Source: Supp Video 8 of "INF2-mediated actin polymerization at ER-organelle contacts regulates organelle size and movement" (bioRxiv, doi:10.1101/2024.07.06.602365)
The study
The authors image organelles in living U2OS cells (a human cell line) and change the activity of INF2, a formin that polymerizes actin, to test what it does to endosomes, lysosomes and mitochondria. One INF2 splice isoform, INF2-ER, is anchored to the endoplasmic reticulum.

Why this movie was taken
It is the endosome part of a set comparing INF2-ER variants in wild-type U2OS cells. Only the endosome channel is shown, in greyscale: Rab5-mCherry, an early endosome marker. Four panels, each labelled: top left, control (GFP alone); top right, wild-type INF2-ER (GFP-tagged); bottom left, INF2-ER(A149D), a GFP-tagged mutant that lacks autoinhibition and so polymerizes excess actin; bottom right, the same mutant after 15-30 min in 1 µM latrunculin B (LatB), a drug that depletes filamentous actin. Live Airyscan confocal time-lapse; 60 frames, about 5 s apart by the printed clock (0 to 293.8 s). Scale bar 10 µm, in the top left panel.

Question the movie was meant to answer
How do endosomes move over about 5 min in each of the four conditions, and does their movement differ between conditions?

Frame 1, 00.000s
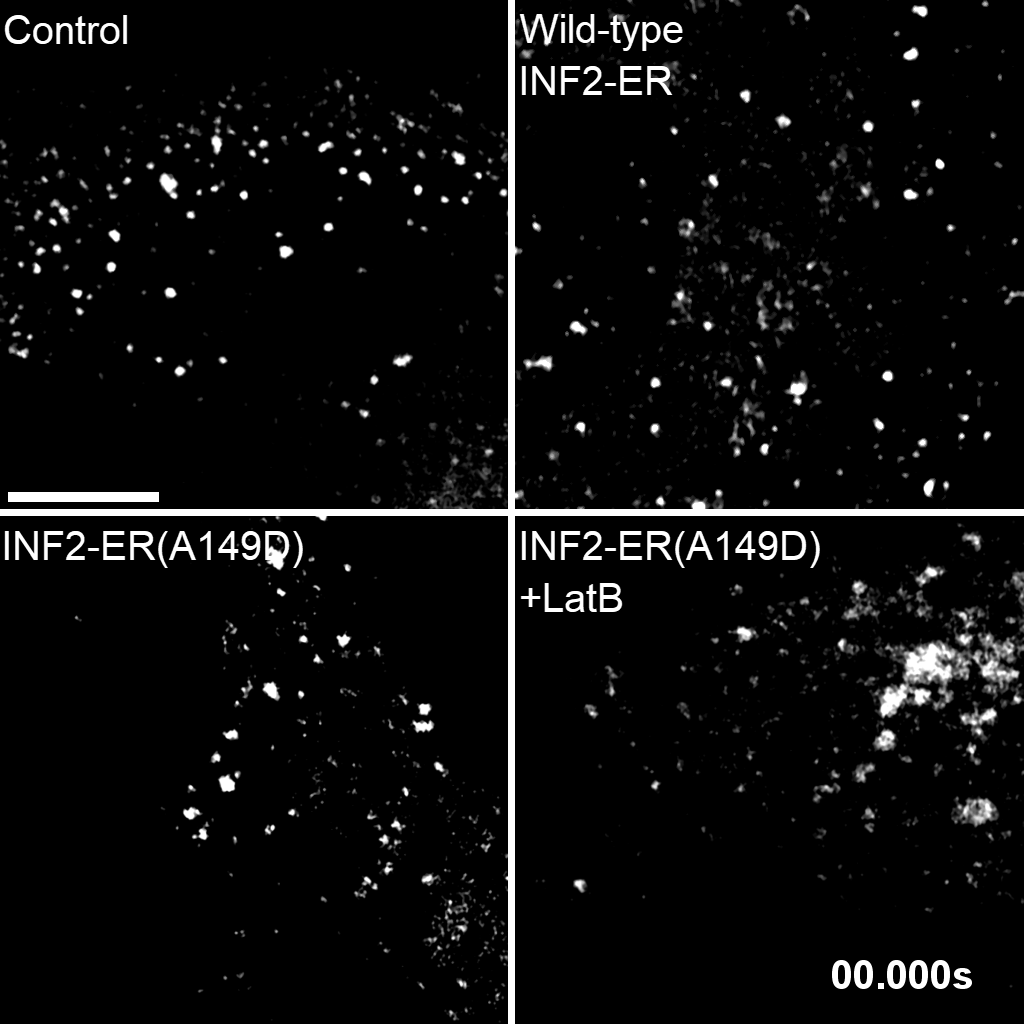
Early endosomes receive newly internalized cargo and sort it for recycling or degradation. Rab5, the small GTPase that marks them here, recruits tethering and fusion factors in its active form. In other work, these endosomes alternate between pauses and runs along microtubules, driven by dynein toward the cell centre and kinesins toward the periphery, while branched actin on their membranes helps sort cargo. They also touch the ER, where INF2-ER is anchored. The A149D mutation frees this formin from autoinhibition, so excess filaments should grow near the ER and could cage or snag endosomes. LatB sequesters actin monomers and tests whether any effect needs filaments, though it removes normal actin too.

At the start, control and wild-type INF2-ER cells hold many separate, compact endosomes dispersed through the cytoplasm; the wild-type cell also has faint, branched Rab5 signal centrally, perhaps tubular endosomes. The A149D cell has more irregular puncta, some in small groups. With LatB, Rab5 membranes gather into ragged clumps up to roughly 4 µm across, probably many clustered endosomes, so actin loss has not simply restored the control distribution in this cell. One cell region per condition cannot separate treatment from cell-to-cell variation, and a single frame says nothing yet about motility.

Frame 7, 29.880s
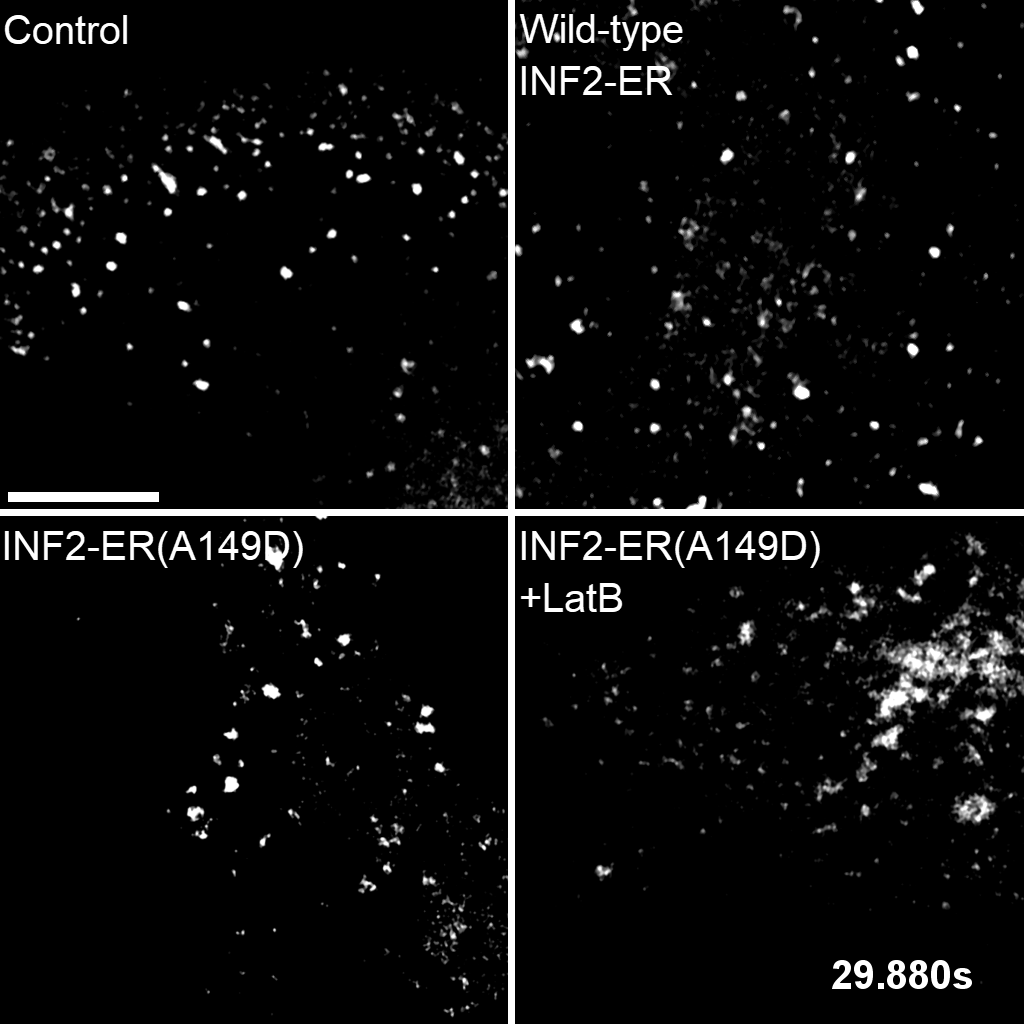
Early endosomes in the control and wild-type INF2-ER cells are making short runs between pauses, which suggests that motors are intermittently pulling on them. Several interior control endosomes travel 1-2 µm, while many in the band near the cell edge barely move. In the wild-type cell, one endosome waits, covers about 2.4 µm between roughly 5 and 15 s, then stops, averaging around 0.25 µm/s. That stop-and-go pattern fits microtubule transport better than free diffusion, and neighbouring endosomes stay put.

With INF2-ER(A149D), most large endosomes and pairs remain within a few tenths of a micron of their starting positions, although small, dim puncta rearrange. Excess ER-linked filaments may be restraining them, but these larger structures could also simply be paused.

With LatB, the largest Rab5 cluster becomes looser and more spread out, while an isolated peripheral cluster shifts about 1.8 µm inward, mostly after 25 s. Some transport therefore persists under LatB, consistent with motors working without a dense actin network.

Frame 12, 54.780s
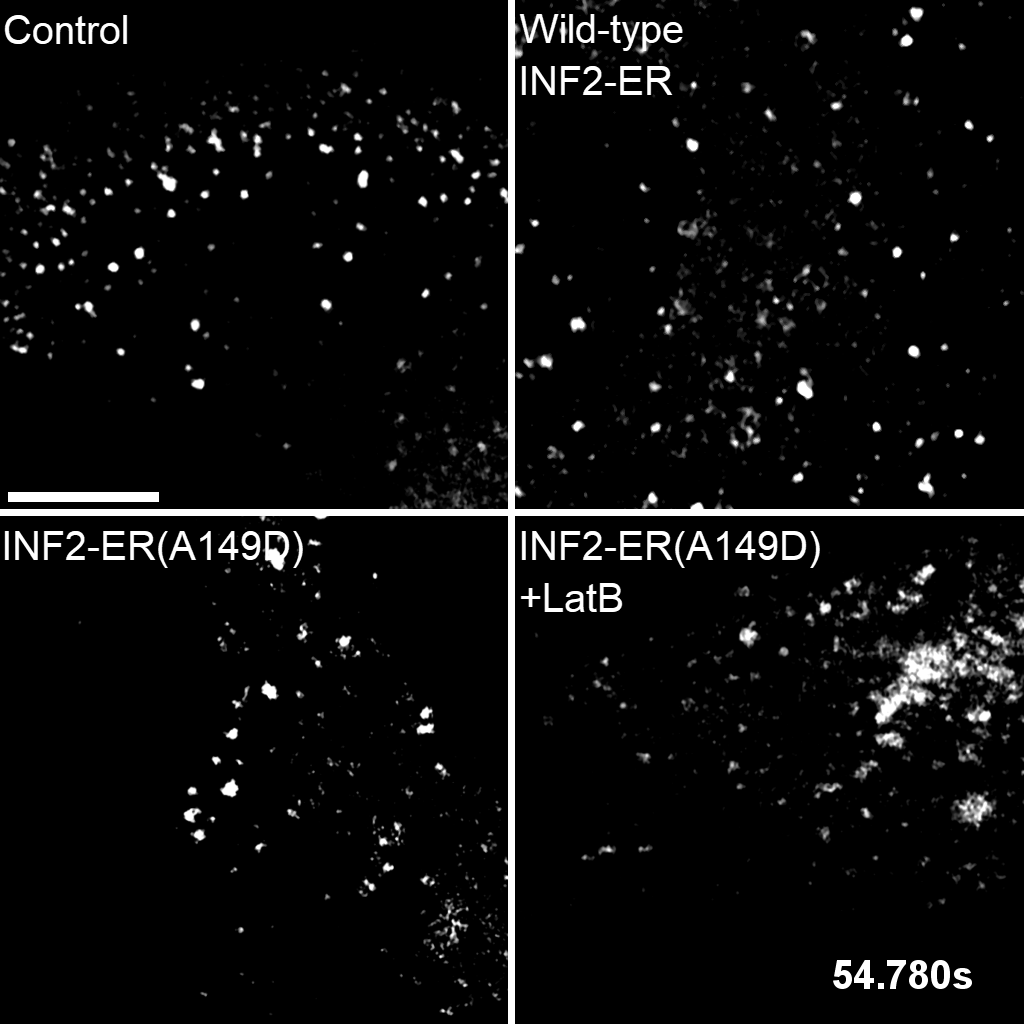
Motors keep moving interior endosomes in the control cell, and several end 1.5-3.4 µm deeper, away from the cell edge. One jumps about 2.7 µm in the first 5 s, slips back roughly 1 µm, then advances again. The inward bias fits dynein, and the reversal suggests opposing motors. Endosomes near the edge stay put, ruling out whole-cell drift. With wild-type INF2-ER, one endosome pauses for about 15-20 s before running, and another covers about 2.4 µm, so long-range transport persists.

In the INF2-ER(A149D) cell, nearly all large endosomes remain within about 0.3 µm of their positions. Another 25 s without a run makes restraint by excess actin more likely than coincident pauses, though lost motor engagement remains possible.

With LatB, the largest cluster regains a dense core, so its earlier loosening was probably reversible rearrangement. The isolated peripheral cluster reverses, returning about 1.5 µm outward by 40 s, and then almost disappears by 45 s; small puncta left nearby may be its fragments, or it may have left focus. That reversal suggests motors can pull it both ways without dense actin. Smaller endosomes rearrange, but larger clusters mostly stay, making any recovery of motility incomplete.

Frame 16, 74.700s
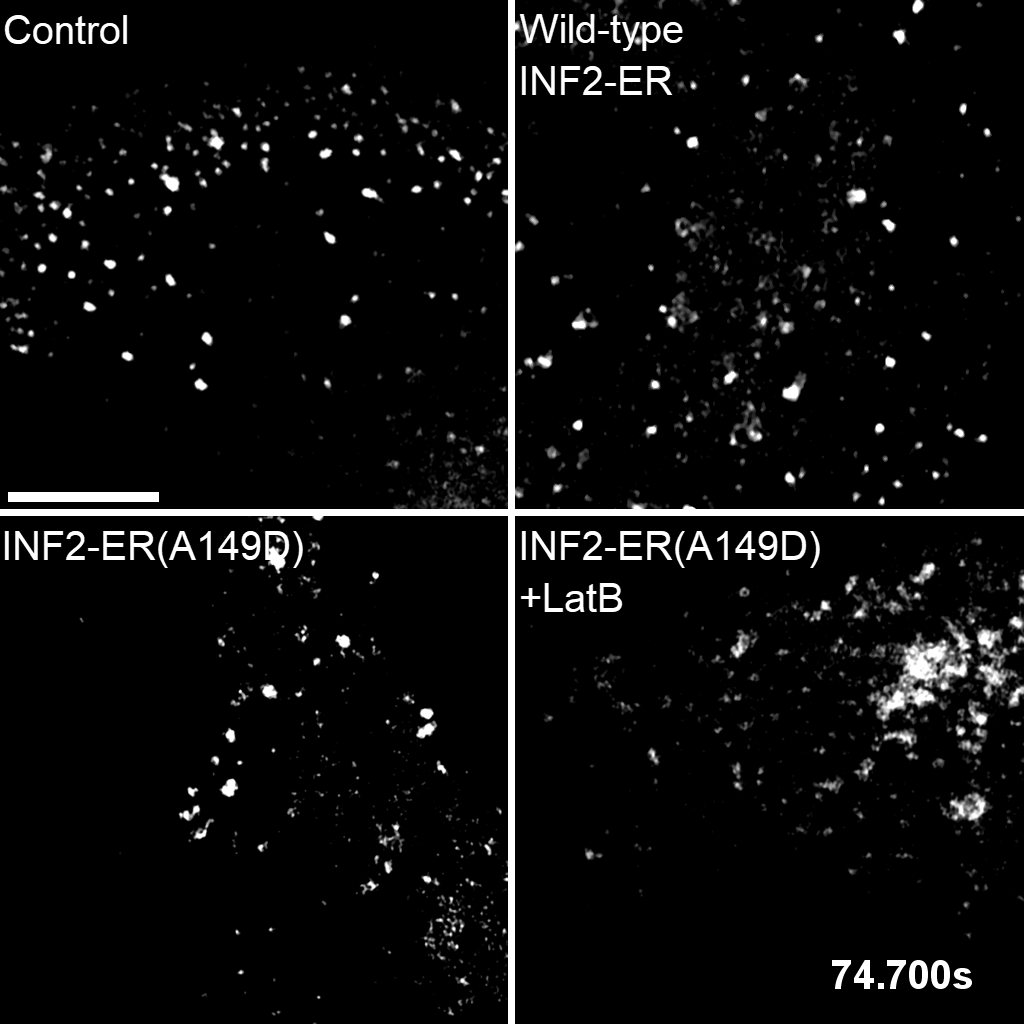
Motors still carry endosomes in both directions in the control cell: one interior endosome advances about 2.7 µm inward over 20 s, while another waits and then apparently moves 1-2 µm back toward the edge in the last 5 s. Probably dynein and kinesin are both active here. With wild-type INF2-ER, one endosome covers about 2.4 µm between 60 and 65 s, almost 0.5 µm/s, then slips back less than 1 µm and stops. A hollow Rab5 structure about 1.5 µm across travels roughly 3 µm over the 20 s, staying in one piece while its ring outline becomes irregular, so it is probably an enlarged endosome or a tight group moving together. A second, fainter hollow outline stays in place within the central Rab5 signal.

In the INF2-ER(A149D) cell, large endosomes still make no runs, yet some change outline in place. Their membranes therefore remain flexible while their positions stay fixed, as expected if local actin holds them back.

With LatB, the largest cluster loses its compact arm and another opens into a looser patch, but both stay largely where they were. Losing filaments may loosen contacts between endosomes without restoring long runs to the clustered ones.

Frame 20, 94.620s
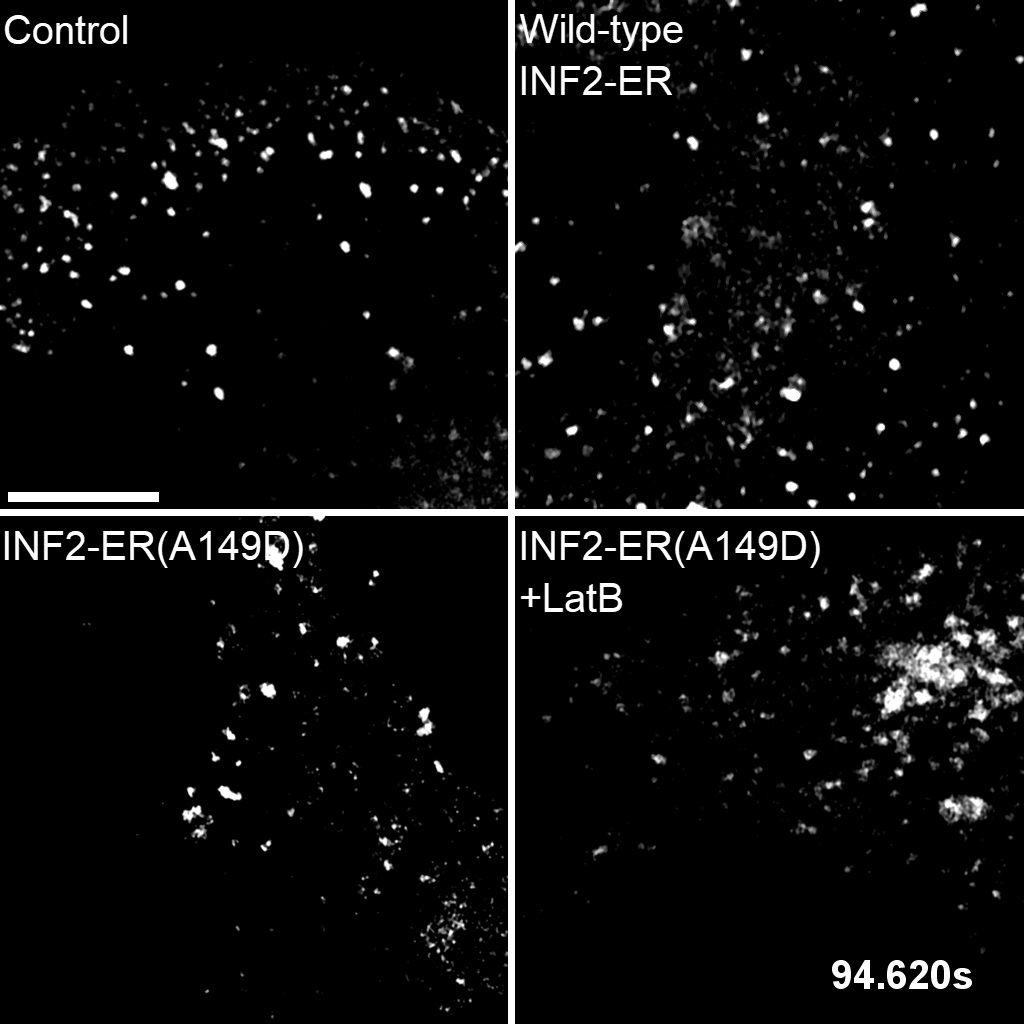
Motors in the control cell have just made one of the longest moves so far. An interior endosome sits nearly still for about 15 s, then appears about 4.2 µm deeper within a single 5 s interval, so if it is the same organelle it averaged about 0.85 µm/s. That speed and inward direction fit dynein. It stops beside a dim, irregular Rab5 structure that was already there, while two other interior endosomes advance only about 1 µm.

With wild-type INF2-ER, two endosomes initially about 3 µm apart come together, seem to touch at about 90 s, and are again distinct about 1 µm apart at 95 s. This could be an approach before Rab5-dependent tethering, but no fusion is visible.

In the INF2-ER(A149D) cell, one large endosome stretches from round to elongated without leaving its place, and most others hold position. Something may be pulling it against a restraint, though two unresolved endosomes could look similar.

With LatB, a midsize cluster shrinks and shifts about 1.7 µm away from the largest cluster. Some clusters therefore do move, but the largest ones mainly reorganize in place.

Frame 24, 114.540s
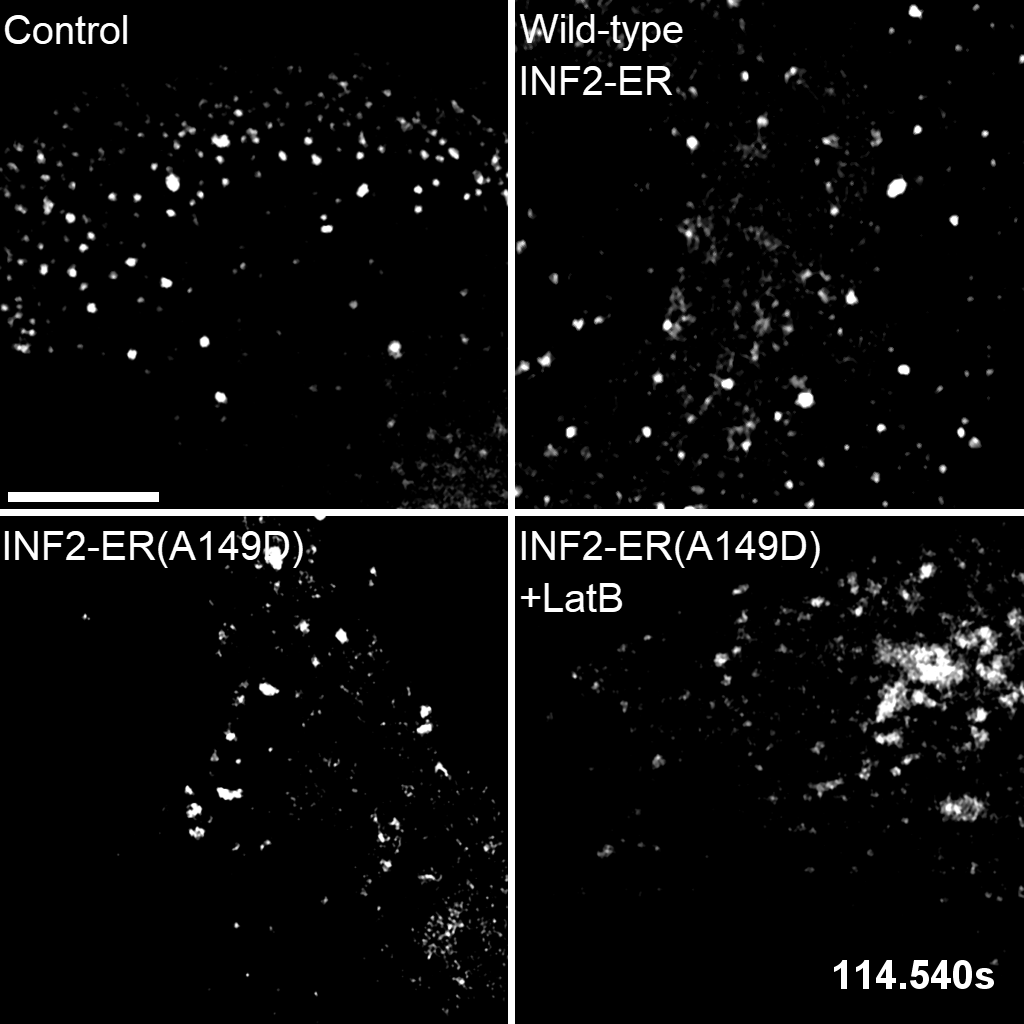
Two endosomes in the wild-type INF2-ER cell, the pair that had drawn together by the last note, now appear to complete their approach. They touch, form one elongated body by about 105 s, then round up into a single large endosome. In the last 5 s this body moves nearly 3 µm as a unit, about 0.6 µm/s. Moving together makes Rab5-driven homotypic fusion likely, though tight tethering below the resolution limit could look the same.

In the control cell, one large interior endosome creeps at first, then travels faster, ending roughly 1.7 µm back toward the edge, probably pulled by kinesin. The endosome that had just run deeper now rests against the dim, irregular Rab5 structure, and by 115 s the two look like one rounded body, so that run probably ended in docking or fusion.

In the INF2-ER(A149D) cell, the large endosomes again make no runs. One group separates into clearer puncta, but only locally, which still fits restraint by excess actin.

With LatB, the largest cluster condenses centrally and the separate midsize cluster stays put, while small puncta reshuffle around them. Filament loss still has not restored clear long runs here.

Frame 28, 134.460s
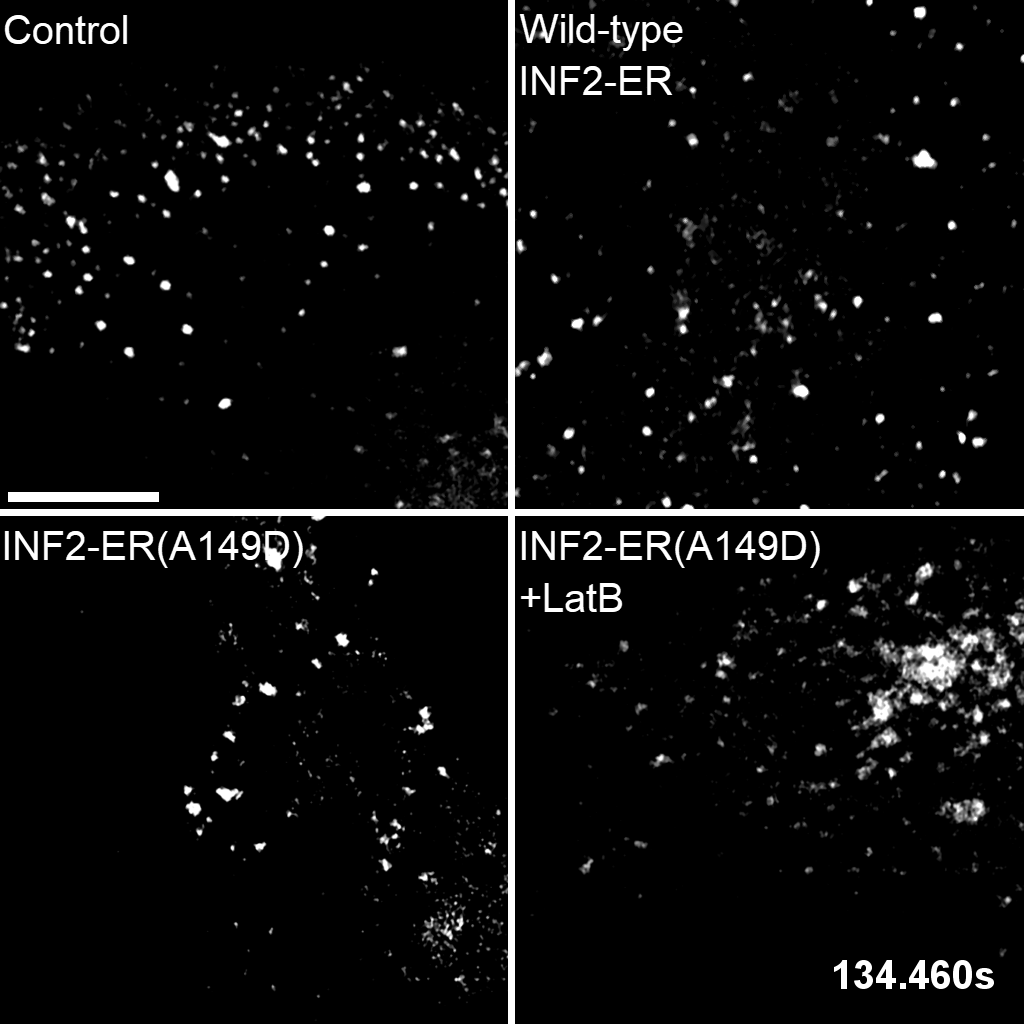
Motors in the wild-type INF2-ER cell restart the large endosome that probably arose by fusion. It idles for about 15 s, drifting back less than 1 µm, then travels about 3.7 µm in the last 5 s as a lobed but single body. Surviving this second run strengthens fusion or firm tethering over chance overlap. A second endosome seems to step about 1.8 µm one way before reversing to end 4 µm from its start. An interior control endosome likewise appears to shuttle 2-3 µm per interval, ending only about 1.4 µm closer to the edge, so net displacement understates motor activity.

With INF2-ER(A149D), large endosomes again stay anchored. One member of the leftmost trio shrinks around 125-130 s, through membrane loss or a move out of focus.

With LatB, the main cluster's arm separates into a compact group, while a small peripheral cluster pauses, then moves about 1.6 µm farther out. Some of its motility therefore persists, but the large clusters only remodel locally.

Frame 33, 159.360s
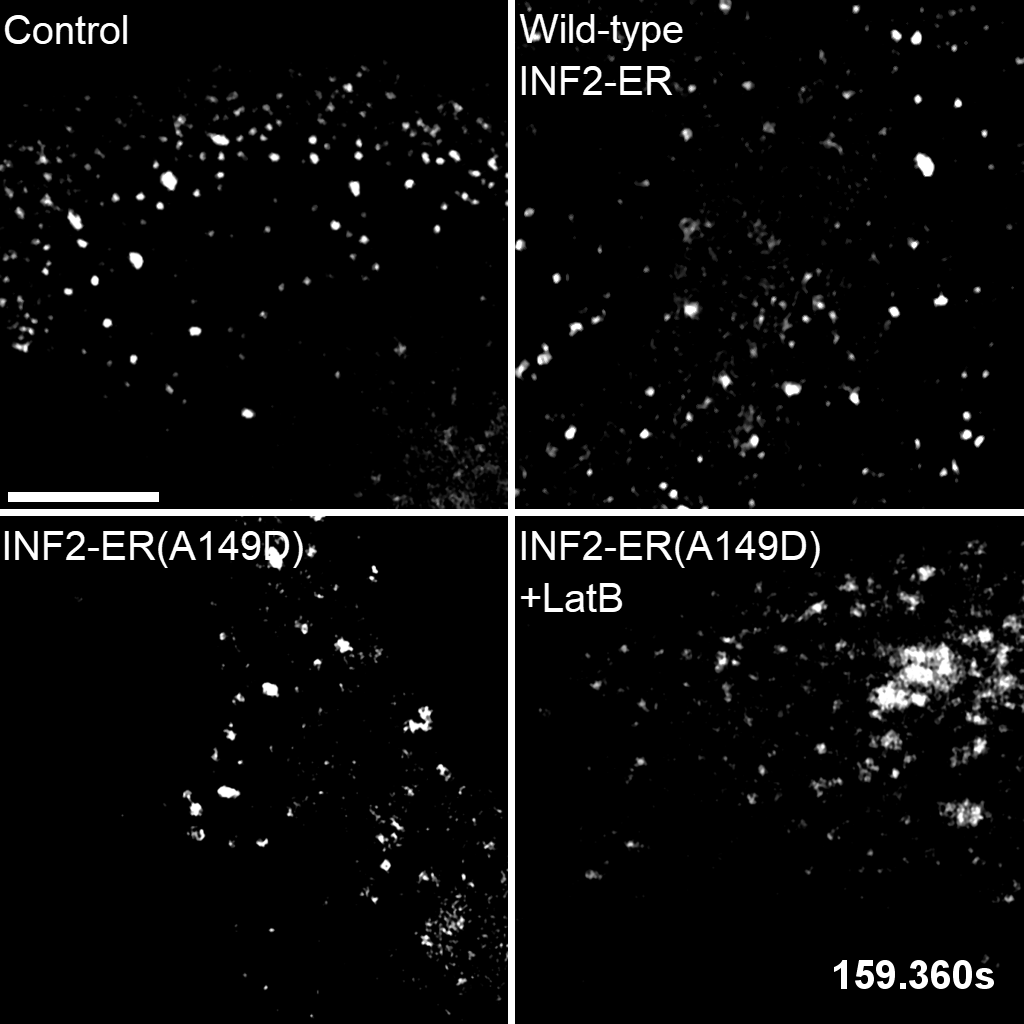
Two interior endosomes in the control cell probably join. They start nearly 3 µm apart, come together as one elongated body by about 149 s, and end as a single larger endosome that holds together. As in the wild-type INF2-ER cell, this fits Rab5-driven homotypic fusion or tight tethering, and shows that transport brings distant partners together. The deepest endosome also advances about 1.6 µm farther inward.

With wild-type INF2-ER, the large, probably fused endosome parks but stays one body. Elsewhere an endosome waits about 15 s, then covers 2.2 µm in 10 s, so motility there persists.

In the INF2-ER(A149D) cell, large endosomes still make no runs; one lobed structure compacts into an oval and a group changes outline, again remodelling in place.

With LatB, the compact group that had separated draws back against the main cluster, so that separation was reversible. A small peripheral cluster waits about 10 s, jumps about 1.6 µm inward in 5 s and returns about 1.9 µm outward in the next 5 s, ending less than 1 µm from its start. Such sudden back-and-forth steps resemble motor pulling in the control cell, while the larger clusters stay local.

